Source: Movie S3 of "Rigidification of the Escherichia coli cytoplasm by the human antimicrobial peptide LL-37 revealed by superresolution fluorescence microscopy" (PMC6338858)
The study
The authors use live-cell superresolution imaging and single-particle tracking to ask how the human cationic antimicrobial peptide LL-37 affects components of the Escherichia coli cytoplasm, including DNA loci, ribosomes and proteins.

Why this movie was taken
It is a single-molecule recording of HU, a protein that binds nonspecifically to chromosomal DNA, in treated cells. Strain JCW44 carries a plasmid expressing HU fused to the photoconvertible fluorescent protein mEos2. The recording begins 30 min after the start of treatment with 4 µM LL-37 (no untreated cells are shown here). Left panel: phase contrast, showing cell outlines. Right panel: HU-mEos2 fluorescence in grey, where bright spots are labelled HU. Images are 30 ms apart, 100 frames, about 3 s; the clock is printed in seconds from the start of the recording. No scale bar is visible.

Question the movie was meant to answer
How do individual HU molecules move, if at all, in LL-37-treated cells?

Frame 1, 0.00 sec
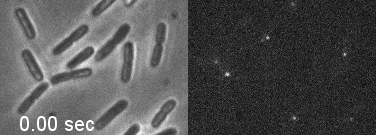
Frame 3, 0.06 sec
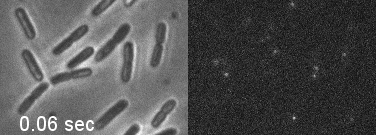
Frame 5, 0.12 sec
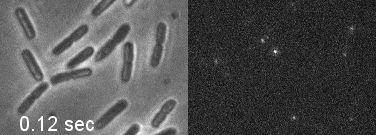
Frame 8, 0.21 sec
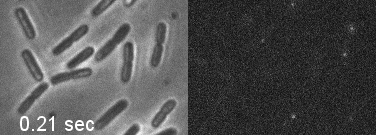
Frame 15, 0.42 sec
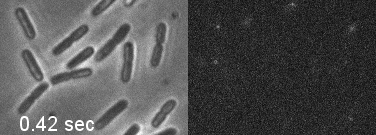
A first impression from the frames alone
Two HU sites keep their positions and spacing across most of the recording. Seen: in the close-ups both sites emit together at 0.00, 0.06, 0.12 and 0.15 s and again at 0.93 s. One is visible near 0.57, 0.84 and 0.99 s. The other is visible at 1.68 to 1.71 s and 2.79 s. I see no displacement of either site beyond roughly a pixel, despite dark gaps of about a second. The notes treated these as separate short events. Inference: two points inside one cell that keep their spacing measure internal rigidity, and shared stage drift cancels out of that measure. A chromosome with normal jiggling should let the spacing fluctuate over seconds. LL-37 crosslinking, a growth-arrested nucleoid or a non-DNA scaffold could all hold it.

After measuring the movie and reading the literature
Two HU spots stay put while blinking
In one bacterium treated with the human peptide LL-37, two labelled spots of the DNA-binding protein HU flash on and off at fixed places about 0.58 micrometres apart, but both are lit together only within the first second, too briefly for their steady spacing to show that the cell interior has stiffened.

The deciding test cannot be run: there is no movie of HU in untreated or fixed cells, so whether LL-37 causes the stillness is unknown. The test the first reader proposed, steady spacing between two spots, was run and is uninformative.

HU normally hops on and off the chromosome. In one treated cell two HU spots keep returning to the same places. The spots are real: they have the microscope's point width, lie inside the cell and flash repeatedly. Site A lights in four episodes between 0.00 and 2.79 s, with dark gaps up to 1.08 s. Site B lights until 1.02 s and is not seen again. A scatters 18 nm per axis and B 22-28 nm, as localisation error alone predicts. Average treated-HU diffusion would have carried them much further. So both sites are immobile.

The spacing claim is overstated. The spots can be fitted together in five of 100 frames, the last at 0.96 s: 583 +- 12 nm. Pairs jiggling like untreated loci would look this steady 20-30% of the time. Taken as single positions, the two sites together lean against untreated locus motion (P=0.07 for the published rate; 0.007 for a guessed subdiffusive law), which is suggestive only.

Such returns are found beyond this cell, but not everywhere: 11 of 55 HU events in 5 of 11 cells, four of the 11 in this cell, against 0.3 expected from positions in other cells. In the treated ribosome movie it is 17 of 56, in 6 of 6 cells. The Kaede movie gives 0 of 11, too few to show absence. Several other recurrent HU sites scatter more than error predicts, so this pair is among the tightest. Repeated flashes are expected of mEos2, which recovers from long dark states, so one bound molecule or a few neighbours suffice.

A rigid chromosome is the paper's own main result: DNA loci stop after LL-37 (Figs. 1, 2), and some ribosomes nearly freeze (Figs. 3, S4). Movie S1 holds a better two-point test: locus spacing changes 1.23 pixels per frame before and 0.23 after treatment, in one cell. For HU the paper plots only 0.18 s and a twofold mean slowdown (Fig. 4). What remains new is re-finding single HU sites over up to 2.8 s. But immobile HU also occurs without LL-37 (23% over 75 ms; stationary phase), and clusters or a non-DNA anchor are not excluded.

Seen: immobile sites. Untested: cause and anchor. This is a mostly expected case.

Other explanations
1. Ordinary slow or stably bound HU, independent of LL-37: about 35%. For: 23% of untreated HU tracks immobile over 75 ms (PMC8022225); a very slow HU state in stationary phase (PMC13126253). Against: those tracks are short, and the same holding would have to last up to 2.8 s for A. Not separable here. It overlaps with the best explanation.
2. Small HU-mEos2 cluster, or a non-DNA or envelope anchor: about 15%. For: A has four lit episodes against a mean of about one blink per mEos2; both sites lie on one side of the cell, 0.24-0.41 um off axis, where Fig. 6C puts few HU molecules beyond 0.35 um. Against: that offset depends on panel registration, uncertain by about 1 px, and the treated HU profile still reaches 0.3-0.4 um. Not excluded.
3. Coverslip debris: under 5%. In-focus detections are 24 times denser in cells than outside.
4. Hot pixels, repeated frames or drift: under 2%.
5. Selection: the pair was picked because it recurs. Several other recurrent HU sites scatter 25-38 nm with 13-21 nm error, that is, more than a fixed point would.

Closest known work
Nearest: PMC6338858 (source; opened). Same cells: rigid DNA loci, a frozen ribosome subset and mean HU slowing under LL-37. Left as new: individual HU sites re-found after dark gaps up to about 1 s, over up to 2.8 s instead of 0.18 s, in treated cells only.
PMC3144238 (opened): mEos2 reblinks after hundreds of ms to many seconds; explains returns to one spot; different system.
PMC8022225 (opened): 23% of HU immobile over 75 ms in untreated E. coli; no peptide, much shorter tracks.
PMC13126253 (opened): very slow HU state in stationary phase; no peptide.
PMC3520911, PMC7536177 (openings only): blinking creates false clusters.

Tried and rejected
Pair-spacing variance as a rigidity test: no power, five frames over 0.96 s. Co-emission of A and B: 5 joint frames, circular-shift P=0.04, but detections are densest early across the field, so not used. Envelope attachment: not established. Kaede as mobile control: 0 of 11 against 0.14 expected by chance, too few to show absence, different clock and pixel. First automatic pairing in S1 mostly tracked burnt-in clock text; discarded and redone on the cell. S5 spacing: some pairs quieten, others do not, foci merge. Uniform-position null replaced with other-cell positions, as the nucleoid fills only part of the cell; result held. Events within a cell are not independent, so the P values for recurrence overstate certainty; the cell count (5 of 11) is the safer number.

